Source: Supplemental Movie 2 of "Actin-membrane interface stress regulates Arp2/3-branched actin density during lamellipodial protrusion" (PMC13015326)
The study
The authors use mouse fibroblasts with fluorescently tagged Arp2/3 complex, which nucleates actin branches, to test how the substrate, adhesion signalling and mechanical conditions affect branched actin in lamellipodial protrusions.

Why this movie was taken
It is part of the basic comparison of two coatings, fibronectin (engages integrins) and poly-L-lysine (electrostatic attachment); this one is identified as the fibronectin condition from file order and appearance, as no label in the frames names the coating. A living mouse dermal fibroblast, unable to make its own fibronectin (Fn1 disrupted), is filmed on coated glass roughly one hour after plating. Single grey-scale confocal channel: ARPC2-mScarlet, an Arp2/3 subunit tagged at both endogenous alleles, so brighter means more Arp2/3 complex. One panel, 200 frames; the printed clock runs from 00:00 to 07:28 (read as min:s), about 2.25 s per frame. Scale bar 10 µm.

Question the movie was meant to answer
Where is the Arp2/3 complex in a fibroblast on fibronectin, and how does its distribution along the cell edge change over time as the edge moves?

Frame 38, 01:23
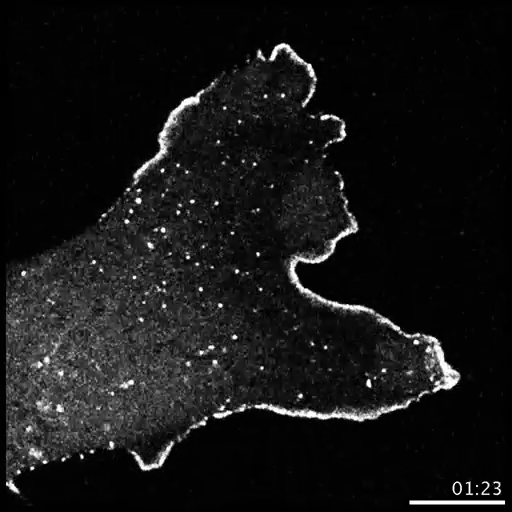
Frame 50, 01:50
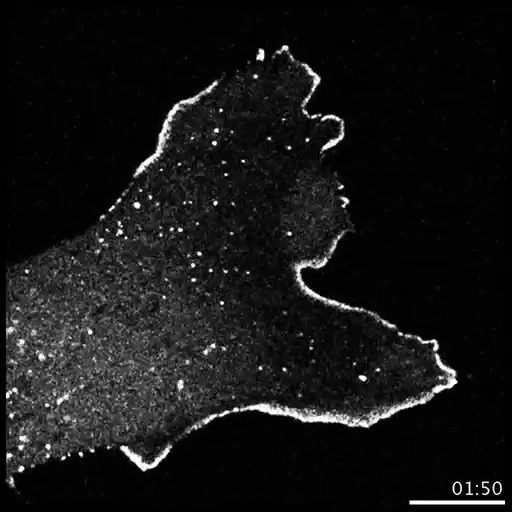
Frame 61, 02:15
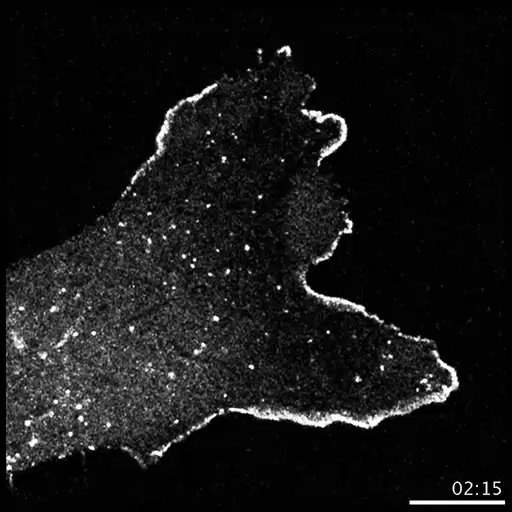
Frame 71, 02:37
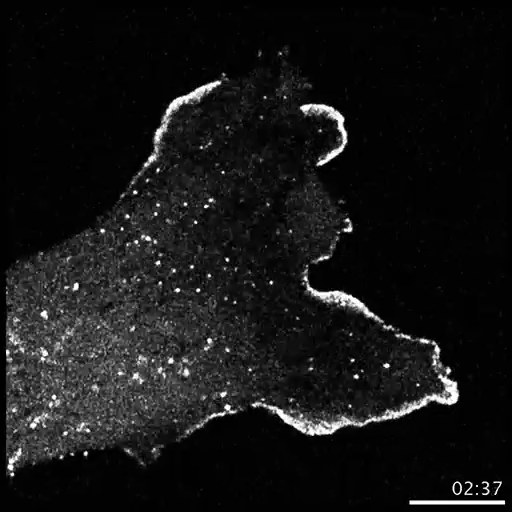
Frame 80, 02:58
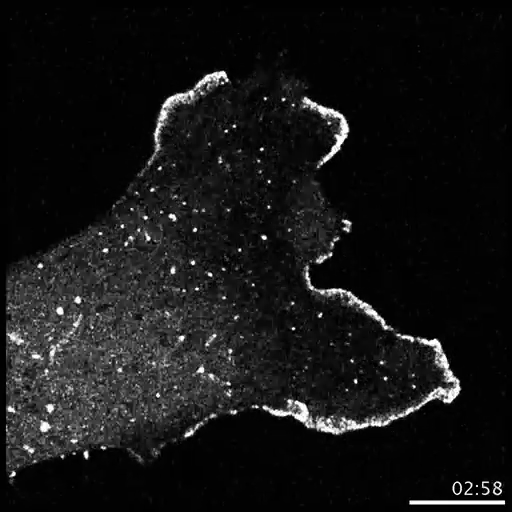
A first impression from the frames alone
Two neighbouring fronts exchange Arp2/3 in approximate antiphase. Seen: while the apex has a rim on its cleft-facing side (about 01:03-01:41), the small lobe carries only a thin one. As the apex rim is lost (02:06-02:37), the small lobe loads a broad band and advances. After the apex is rebuilt with a deep band (05:29-06:41), the small lobe fades and shrinks. When the apex band turns ragged and clears (07:01-07:28), the small lobe reloads and protrudes. Both are lined at about 04:40-05:29, so exclusion is incomplete. Inference: the notes favoured purely local control, but repeated reciprocal switching suggests coupling through membrane tension, a limited WAVE/Arp2/3 pool or lateral inhibition. With only about three exchanges in one pair, chance remains possible.

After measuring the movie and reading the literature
Neighbouring lobes take turns carrying branched actin
In one crawling mouse fibroblast, two neighbouring bumps of the cell edge swapped the actin-branching complex three times in seven minutes, but such a pair can arise by chance among independently cycling stretches of edge, and whether the bumps influence each other was not tested.

The decisive tests are missing or went against coupling. No movie here perturbs one of two neighbouring lobes, and the antiphase pair is 1 pair in 1 cell, not repeated in 4 other movies.

What is seen is real. The apex and the small lobe across the cleft load and lose Arp2/3 as mirror images over 200 frames (r = -0.71, detrended -0.88). Boxes following the cleft agree (-0.64; areas -0.70), as do 27 of 27 measurement variants (-0.35 to -0.80). Three reversals, near frames 56, 130 and 191, are matched within 2-4 frames, with no clear leader. The third is partial, and both lobes are lit for about 20 frames.

The pair was picked by eye, so the fair question is how often some neighbouring pair looks like this. Among 62 adjacent window pairs on this cell the mean correlation is +0.09 and this pair is the extreme. Surrogates with each stretch's rhythm but no coupling reach such an extreme in 31-80% of runs. Coupling is therefore not shown.

I first explained the swap by an active band sliding along the edge. That holds from left flank to apex: the band's end advances clockwise, direction beats 300 of 300 surrogates, and the flank switches off in order (rho = 0.89, 9 windows). It fails across the cleft: the asymmetry has the wrong sign (-0.21, p = 0.21), and in the last exchange the lobe loads from its far side towards the apex (rho = -0.90). So the apex has its own source, and the lobe seems to cycle separately. Independent cycles are the best-supported reading, at about 60%; local coupling, at about 25%, stays open.

A shared pool cannot be tested here, because nearly identical grey-level histograms in every frame would force a steady total. A fibronectin WAVE1/Arp2/3 cell shows one handoff; spreading and PLL movies show mainly positive neighbour correlation, though one is coarse and one short. In the optogenetic fibronectin movie another lobe declines only as slow drift (+0.13 after detrending).

Figures 1-3 and the supplement text returned do not compare fronts within a cell; Figures 4-8 were not opened. Transient, laterally spreading lamellipodia are known (PMC3914813), as is the idea of competing fronts (PMC4900667). What is left is one clear example worth testing in many lobe pairs with raw intensities.

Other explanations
1. Real local coupling of the two lobes (lateral inhibition, or mechanics shared at the cleft), about 25%. For: zero-lag mirror image, anticorrelated areas, and in frames 165-185 the lobe is dark while the apex is bright up to the cleft. Against: selection (31-80% by chance), 1 pair in 1 cell, both lit for about 20 frames, no leader. Needed and not run because no such data exist: perturb one of a pair of neighbouring lobes, or many lobe pairs with unscaled intensity.
2. One active band sweeping across the cleft from apex to lobe, about 8%. I first favoured this; the direct test came out against it: apex-to-lobe direction asymmetry is -0.21 (p = 0.21, wrong sign), and in the last exchange the lobe loads from its far side towards the apex (rho = -0.90, 8 of 9 windows). Only in frames 40-57 does the rim visibly run down the apex side to the lobe.
3. Whole-cell limited pool or global membrane tension, about 5%. Against: adjacent pairs average +0.09; mean over 12 blocks is -0.055, no lower than the -0.09 of a fixed sum. For: total rim is steadier than independent stretches would give (CV 5.9% against 11.3%), but frame-wise scaling would do this by itself, so the test is void in this file. Movie 6 shows a slow decline at the other lobe that disappears on detrending.
4. Display or region artefact, about 2%. Frame-wise scaling cannot switch adjacent lobes in opposite directions, and the swap is visible by eye.

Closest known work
Nearest: PMC3914813, Formation of Transient Lamellipodia (opened by search words). It reviews lamellipodia that repeatedly appear and retract in all directions, lateral waves and bulges travelling along edges, and models them as excitable actin. Same: transient, laterally spreading lamellipodia on a scale of minutes. Different: a model; no endogenous Arp2/3 and no antiphase lobe pair.
PMC4900667 (opened by search words): membrane tension via PLD2/mTORC2 limits actin assembly in neutrophils, and simulated fronts suppress each other. Same: front competition as a concept. Different: cell type, and competition is simulated.
PMC13279283 (opened by search words): long-range Rac-Rho activation; cites winner-take-all fronts. Different: front-back polarity.
Not opened, abstracts only: PMC4766498, PMC7380942, PMC10724141.
Left as new: one example, in one cell, of repeated near-antiphase in endogenous Arp2/3 at two lobes either side of a cleft.

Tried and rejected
Sweep across the cleft: my first favoured explanation, lowered after a direction test gave the wrong sign between apex and lobe; over the whole flank-apex-lobe arc the direction is not significant either (p = 0.087). Limited-pool test from the cell total: void because of frame scaling. Leader-follower: no clear lag. General lateral inhibition between neighbours: adjacent pairs average +0.09 here and about +0.2 to +0.47 in movies 1, 4 and 8. Movie 4 as a replicate: one handoff, raw r = -0.03 and +0.58. Movie 6 as a perturbation test: automatic contour failed with empty bins and NaN; hand boxes gave only slow drift. Phase-randomised p = 0.04 for the chosen pair is not used as evidence, because the pair was chosen by eye.

